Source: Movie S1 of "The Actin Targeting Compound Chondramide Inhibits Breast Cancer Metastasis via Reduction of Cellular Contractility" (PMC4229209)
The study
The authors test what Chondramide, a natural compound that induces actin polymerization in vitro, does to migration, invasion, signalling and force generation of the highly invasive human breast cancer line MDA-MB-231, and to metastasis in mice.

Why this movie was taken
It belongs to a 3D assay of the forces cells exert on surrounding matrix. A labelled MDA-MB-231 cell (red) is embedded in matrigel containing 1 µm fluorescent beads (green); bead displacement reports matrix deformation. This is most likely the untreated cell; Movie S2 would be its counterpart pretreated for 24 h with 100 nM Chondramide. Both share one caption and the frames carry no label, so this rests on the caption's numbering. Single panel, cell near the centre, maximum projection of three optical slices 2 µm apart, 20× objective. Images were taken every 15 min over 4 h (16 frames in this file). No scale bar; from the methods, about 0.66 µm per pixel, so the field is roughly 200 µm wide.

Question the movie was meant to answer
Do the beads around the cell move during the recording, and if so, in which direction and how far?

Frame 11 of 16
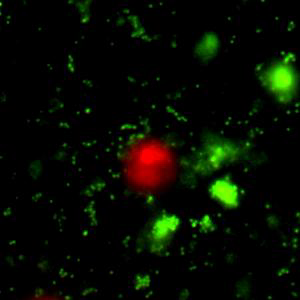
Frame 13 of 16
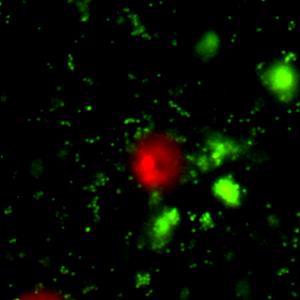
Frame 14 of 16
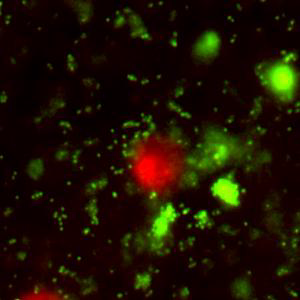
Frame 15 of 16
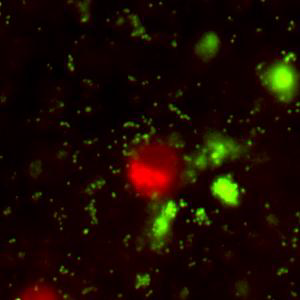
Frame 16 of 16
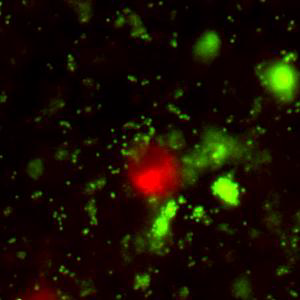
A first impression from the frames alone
A bead pair leaves its close neighbours and runs toward the cell, perhaps carried by the cell and not embedded in deforming gel. Seen: the pair begins beside the small clump, then moves up and left toward the cell much faster than that clump, in successive steps (notes: about 6, 5 and 2-3 µm against 3, 2.5 and 1.5-2 µm), and the gap between them widens. Inference: so steep a difference over a short distance is hard to produce in a smoothly deforming gel. The beads may be gripped and hauled in by a thin protrusion, or the matrix may be tearing or being cleared locally. If so, the largest displacement in the movie does not report matrix strain in the same way as the others, which matters for the assay.

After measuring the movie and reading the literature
Cell pulls in one small patch of gel
In one untreated cancer cell, a bead pair is pulled about 18 µm toward the cell in the last hour of the film, but nearby beads are dragged along in a graded way centred on the pair, so it did not simply break loose from the gel.

What cannot be tested comes first: this is one event in one untreated cell, in projection, without labelled matrix or membrane and without unloading. Cause and mechanism are therefore open.

The movement itself is real. The pair is the same object throughout. After slow drift it travels about 18 µm toward the cell in the last four intervals while the neighbouring clump covers 7.5 µm, and the gap between them grows from about 9 to 13 µm. An automatic tracker confirms it as the largest move among 90 beads. A refocus and contrast step occur at the same time, but background shift is about a pixel against 27.

The inference that it leaves its neighbours is too strong. The bead beside it moves 13.4 µm, the bead behind 13.0 µm, and beads further off 2-7 µm apart from an aggregate lobe at 10 µm. With the pair left out, the other 13 beads still point to a centre within 6 pixels of the pair in 13 of 13 leave-one-out runs, and 0 of 2000 shuffles fit as well. Cell-centred contraction fits much worse. So the pull is focal and the surroundings are coupled to it. Whether the cell grips the pair or nearby gel is not decided: a gripped bead that drags gel would look alike.

Several results limit this. The pair exceeds smooth local predictions, 26.8 against 20.7 and 16.5 pixels. An exponential decay fits slightly better than the 1/r law of a point force, so no elastic law is claimed. The aggregate lobe, the only bead tracked ahead of the pair, moves about twice the trend. Gaps that grow by 41% to over 100% and hardly close leave room for yielding. No protrusion is seen.

One milder event precedes it in the same cell. In Movie S2, 0 of 1 treated cell shows a comparable run; one surface bead moves about 5 µm. With one cell per condition this says nothing about the drug.

The paper's Figure 6A shows this cell, and its averaged velocity map has an undiscussed hotspot at this place. Its 21 µm windows and time averaging blur the burst, a known weakness of PIV. Local directional pulling by this cell line is known in collagen, with related results in spheroids and Matrigel. What remains is a single example of a rounded cell in Matrigel whose pull is centred some 25-30 µm beyond its visible edge. Membrane and matrix labels, followed by relaxation with an actin drug, would separate grip, tether and yield.

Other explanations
1. Pair carried free of the gel, leaving its neighbours (the strong form of the reader's reading): about 8%. For: it outruns an affine prediction from the five nearest beads, 26.8 against 20.7 px, and a quadratic one, 16.5 px, and its excess over the median neighbour is 13.5 px, the largest found. Against: graded motion of beads behind and beside it, with centre recoverable without it. The weaker form, the cell or a thin protrusion gripping the pair and dragging gel with it, is a version of the best account and is not excluded; no protrusion was seen.
2. Local tearing or yielding as well as pulling: cannot be tested; perhaps 40% that some occurs, since gaps grow 41%, 61% and over 100% and hardly close. No sharp jump between moving and still beads was found at this bead density.
3. Even contraction around the cell: under 3%. Clump and pair start 73 and 69 px from the cell centre yet move 11 and 27 px; a cell-centred power law predicts 12 px.
4. Refocus, contrast step or bead swap: under 3%. The two largest steps include one after frame 14 and identity holds.
5. Pull from an unlabelled or out-of-plane cell, or by the large aggregate the pair converges on: about 10%; the outlying aggregate lobe leaves room for it.

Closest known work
Nearest: PMC3316584 (opened, passages), MDA-MB-231 single cells locally contract collagen, with anisotropic strain highest at cell poles. Same: local directional pulling by this line. Differs: collagen, elongated cells, strain centred close to the cell. 
PMC10605924 (opened, passages): spheroid cells pull collagen with long protrusions, which the authors say are lacking in single cells in 3D. 
PMC9523704 (opened, passages): single MDA-MB-231 in Matrigel; stepwise forces from extending protrusions, smaller and faster. 
PMC13768457 (opened, passages): landmarks near spheroids move inward late, when a protrusion appears there. 
PMC3382645 (opened, passages): muscle cells haul collagen. 
PMC9216574 (opened, passages): PIV fails on large local deformation; this covers the assay warning. 
PMC7612859 (opened, passages): Matrigel predominantly linear over a wide strain range. 
PMC4229209 (opened): source. 
Left as new: only the one-cell example of a pull centred beyond a rounded cell in Matrigel.

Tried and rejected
Red-channel stretch for a tether or protrusion: none convincing; bead bleed-through and a baseline jump at frame 14 limit it. Linking the cell's bright lobe to the pulled side: lobe turns late, but sector flow is too noisy at the refocus; the earlier claim that pulling sites alternate is withdrawn. First step census returned nothing; rerun in a check, where some large single matches look like mismatches. Template tracking of the trailing bead slipped early on, so peaks in frames 12-16 were linked by eye and then checked automatically. That search flagged further spots in the main movie; those inspected at (84,194), (111,157) and (208,170) are blurred or ambiguous and are not counted. The elastic 1/r law as proof was dropped after the exponential fit. Two searches were uninformative.

